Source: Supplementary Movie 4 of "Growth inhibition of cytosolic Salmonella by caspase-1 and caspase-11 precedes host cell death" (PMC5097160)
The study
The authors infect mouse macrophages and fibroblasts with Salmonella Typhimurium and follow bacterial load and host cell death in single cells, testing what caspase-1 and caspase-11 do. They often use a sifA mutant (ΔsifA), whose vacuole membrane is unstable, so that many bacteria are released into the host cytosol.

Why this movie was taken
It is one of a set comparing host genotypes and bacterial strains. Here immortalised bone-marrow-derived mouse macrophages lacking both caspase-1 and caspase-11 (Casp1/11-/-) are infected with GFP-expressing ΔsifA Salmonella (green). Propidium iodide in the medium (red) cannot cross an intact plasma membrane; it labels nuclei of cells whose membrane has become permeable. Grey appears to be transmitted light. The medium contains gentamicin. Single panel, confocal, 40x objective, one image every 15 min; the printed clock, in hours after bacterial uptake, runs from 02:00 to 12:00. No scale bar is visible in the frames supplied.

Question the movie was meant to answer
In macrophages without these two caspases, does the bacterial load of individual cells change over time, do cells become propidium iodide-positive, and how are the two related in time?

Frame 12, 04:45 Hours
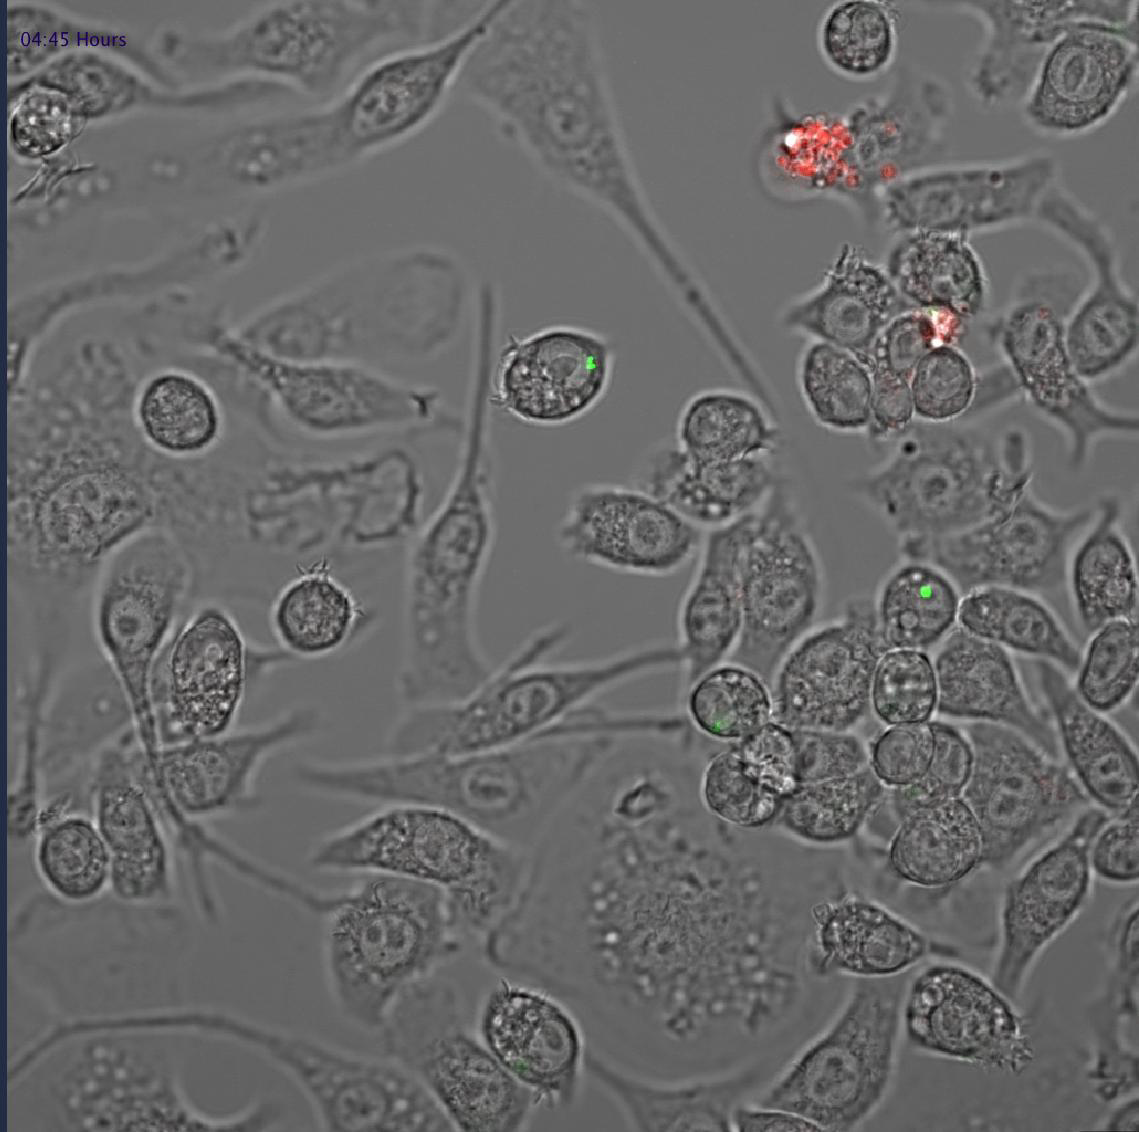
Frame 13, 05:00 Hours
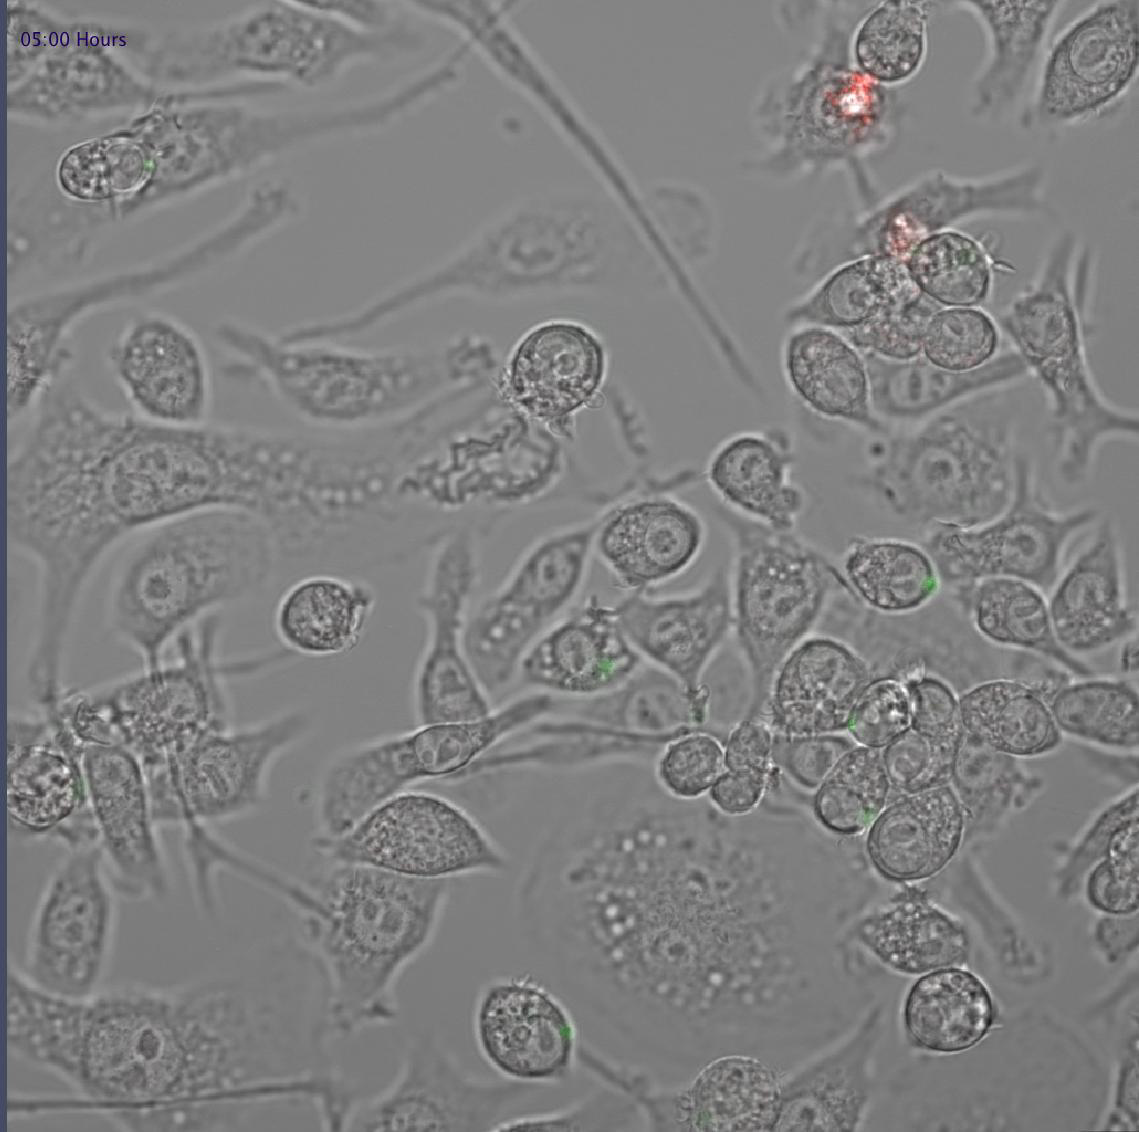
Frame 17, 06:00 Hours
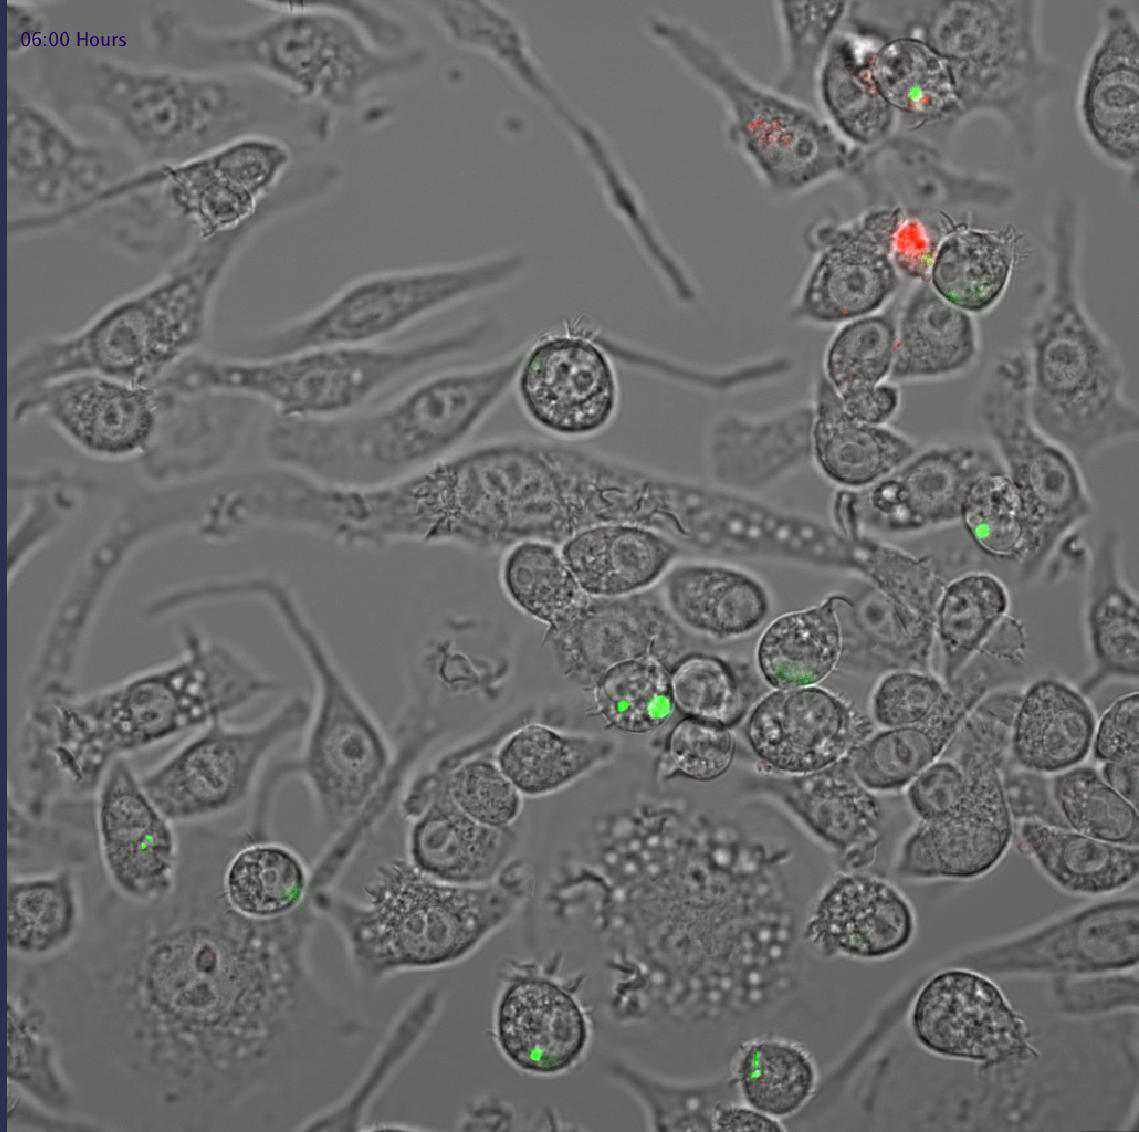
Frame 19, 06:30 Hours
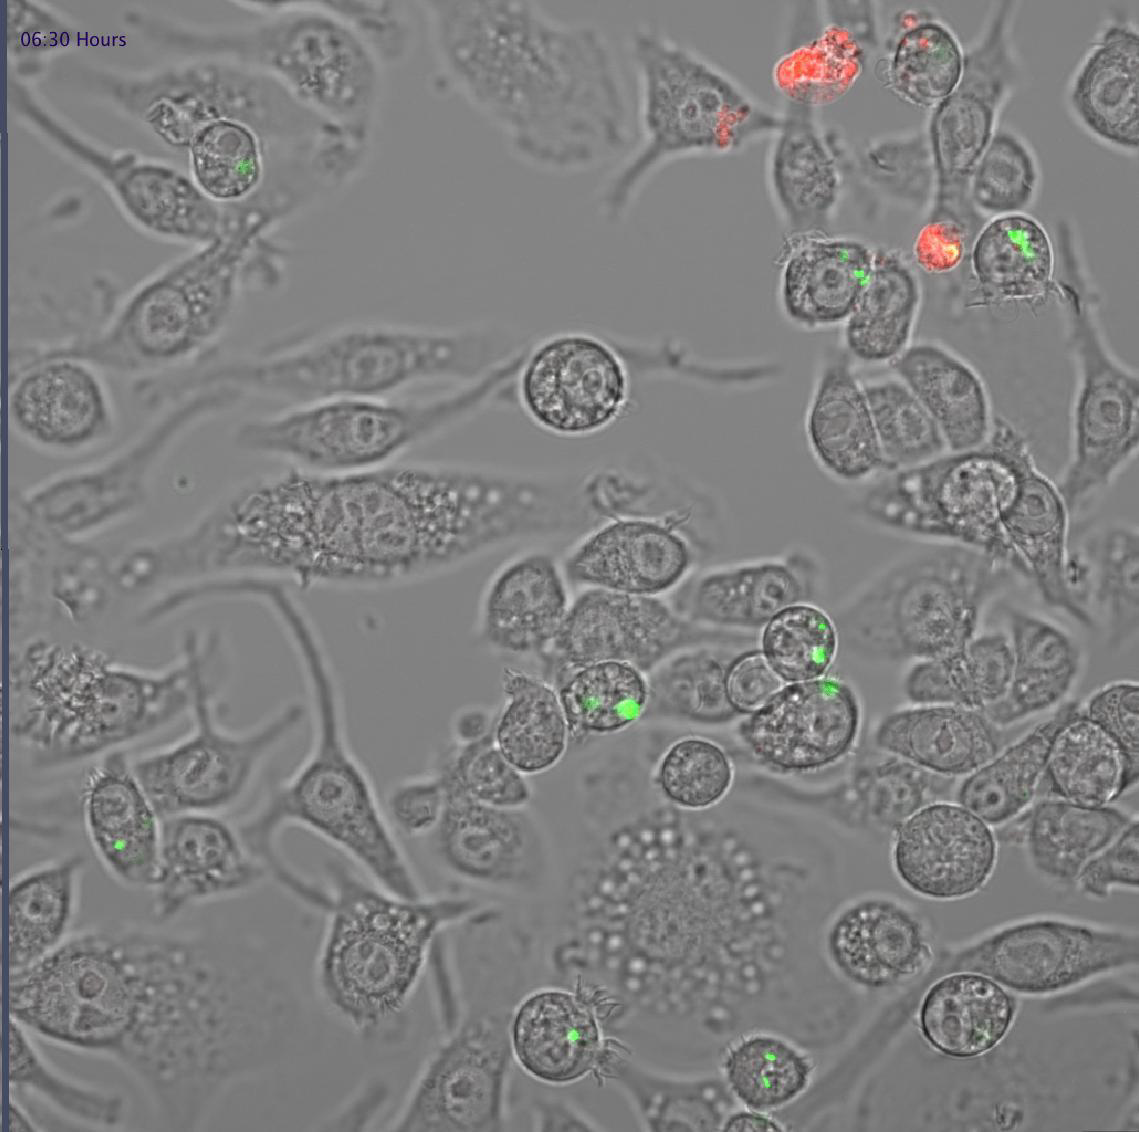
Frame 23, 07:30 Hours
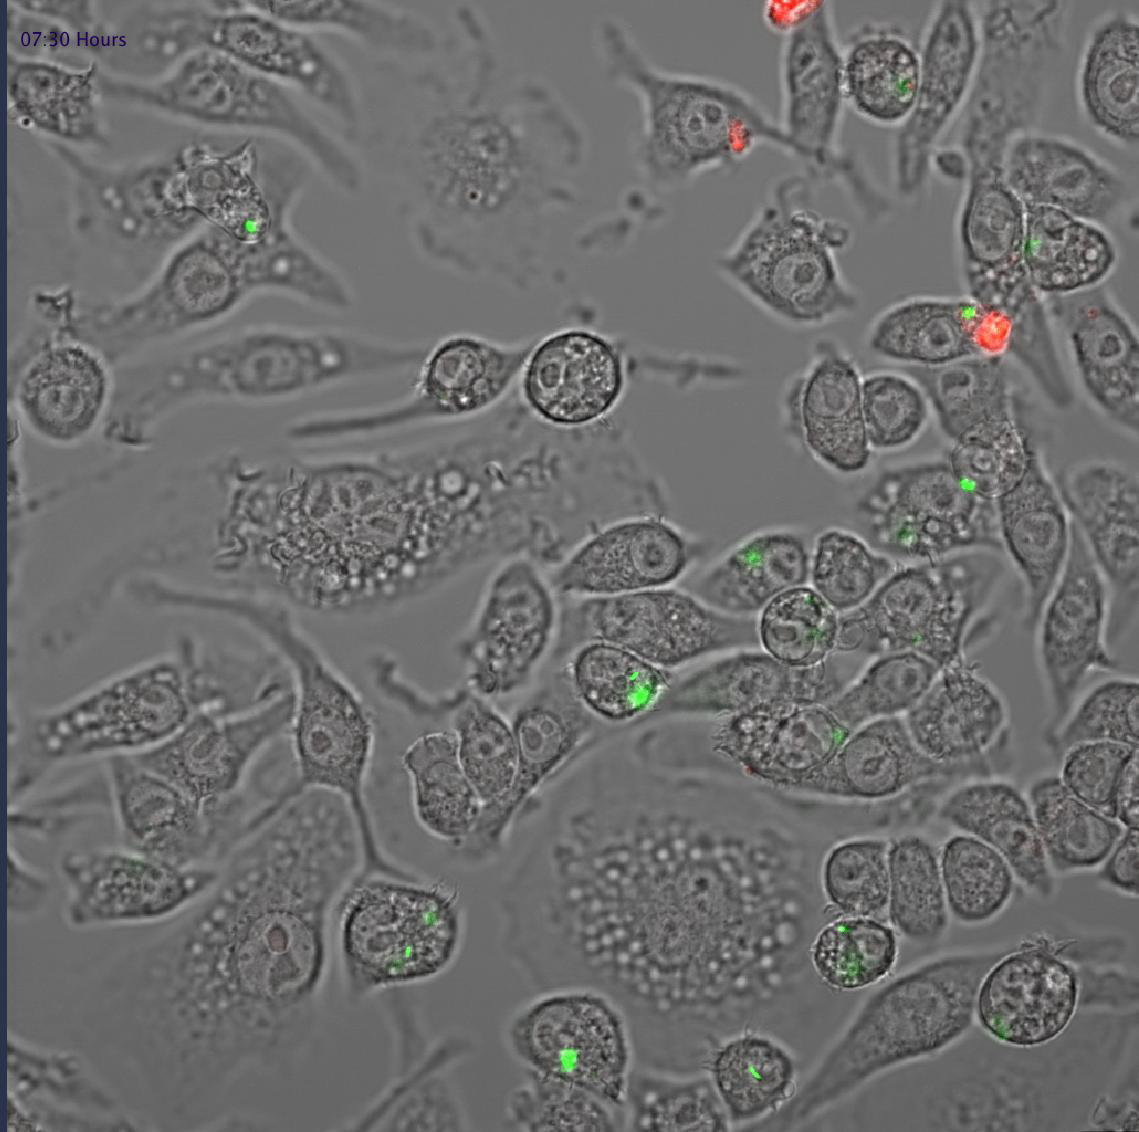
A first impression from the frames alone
An early-infected macrophage carries only a few foci for more than seven hours while other hosts fill with bacteria. This macrophage shows clear GFP at 04:30-05:30, as bright as early foci in hosts that later filled. At later times (about 07:15, 08:30, 09:30, 11:15 and 12:00) it or its touching partners show at most small foci. It keeps a sealed membrane and a clear nucleus. Loss of caspase-1 and caspase-11 therefore does not make every infected cell permissive. Inference: its bacteria may stay in an intact vacuole, be non-growing, or be dead but still fluorescent. This within-genotype split is as interesting as the mean rise in load, and the notes stop following this cell after about 05:00.

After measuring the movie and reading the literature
One infected macrophage never fills with bacteria
In macrophages lacking two defence enzymes most infected cells fill with Salmonella and then leak, but one tracked cell stayed intact with few visible bacteria for ten hours; the paper's own graph already shows that roughly a tenth of infected cells end this way.

What cannot be tested comes first. The movie has one focal plane and one bacterial colour, so whether the bacteria sit in a vacuole, are dead, dormant or newly taken up is undecided.

Salmonella lacking sifA escapes its vacuole, and in macrophages without caspase-1 and caspase-11 most infected cells fill with bacteria and then admit propidium iodide. The first reader singled out one that did not.

The observation holds for that one cell. It can be followed through all 41 frames, is infected from 02:00, and shows GFP above threshold in 15 of them. Its GFP area peaked at 400 pixels at 04:30, was at most 128 between 06:00 and 10:45, and it never took up propidium iodide. The result does not depend on the size of the measuring disc. A host near the bottom edge, starting with 168 pixels at 04:30, passed 7,000 at 10:45 and then took up dye. So in this pair early load did not predict fate. By eye the cell is one of roughly 20 GFP-positive hosts in the last frame.

Several results qualify the picture. GFP was visible in 5 of 7 frames to 06:00 but 4 of 20 afterwards, which hints at loss; yet blanks also occur at 03:00-03:30, before any loss, so movement through the plane may suffice. Area then rose from 104 to 280 pixels between 11:15 and 12:00, just after free bacteria appeared nearby. Some late foci lie at the contact with a neighbour. Macrophages can be reinfected, but the authors who showed it thought this unlikely under gentamicin. Filling after 12:00 is not excluded.

I tracked no lineages in the other movies. All three contain small GFP clusters at 12:00, a weak proxy.

The interpretation is partly supported: one cell is enough to say that loss of both caspases did not make every infected cell fill by 12:00. Its cause is untested.

The paper already counts this class. About 80% of infected cells show medium-to-high replication; in Fig. 4f, by my reading, about 9% remain propidium iodide-negative with low load at 16 h. Fig. 6e gives about 75% with cytosolic bacteria but 40% with more than thirty. Fig. 7 and Supplementary Fig. 5 add no single-cell loads for this genotype in culture. Related work shows per-cell loads in caspase-1-deficient human macrophages and non-growing Salmonella.

Judgement: a real, well-tracked example of something the authors plotted. The only remainder is this cell's possible loss and late regain, for which one cell is too little.

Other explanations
1. Growing load outside the imaged plane: about 5%. The plane usually passes through nucleus and granular cytoplasm; the tracked filled host is GFP-positive in every measured frame from f18. Not excluded formally without z-stacks.
2. Cell swapped in tracking: about 2%.
3. The same few bacteria throughout, moving in and out of plane: about 40%. Fits intermittent foci, including blanks at f5-7 and f13-14, before any supposed decline. These blanks count against the clearance reading.
4. Late outgrowth of original bacteria: about 15%. The f38-41 rise fits, and the vacuolated giant cell at left filled only after about 11:00.
5. Bleaching or gain change: unlikely, as other hosts brighten in the same frames; but mean grey falls from 129 to 115 at f36, so intensities across that step are not strictly comparable.
Rivals 3, 4 and the clearance/uptake reading divide one case.

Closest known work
Nearest: PMC5097160 (opened) - same cells, strain and movie; Fig. 4f counts PI-negative low-load cells. What is left as new is only the time course of this one cell, with a possible fall and late re-appearance.
PMC11957546 (passages opened): bacteria per cell in human CASP1-/- THP-1 macrophages, one dot per cell, 150 cells per genotype. Human cells, WT Salmonella, fixed time points.
PMC8096953 (passages opened): non-replicating Salmonella by fluorescence dilution in RAW264.7, with ΔsifA among the strains. Caspase-competent host, no single-host time-lapse.
PMC3427505 (passages opened): macrophages already infected can be reinfected, seen by confocal time-lapse with z-stacks. WT bacteria, early times; its authors consider reinfection unlikely after gentamicin, which counts against my re-uptake reading.

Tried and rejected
Hidden haze: contrast-stretched green in all 41 frames shows none, but the display black level clips faint light. Disc-size dependence: radii 45-90 px tested; low load holds at all. A fraction of contained hosts from tracked lineages: not obtained, as crowding at 15-min intervals makes lineages unreliable. Possible second non-filling host: the giant flat cell at lower centre has foci at f1-3 and f8 and only a trace at f38 in the frames viewed, but is thin and out of focus, so it is not counted. Late rise could not be assigned to growth, uptake or a neighbour.

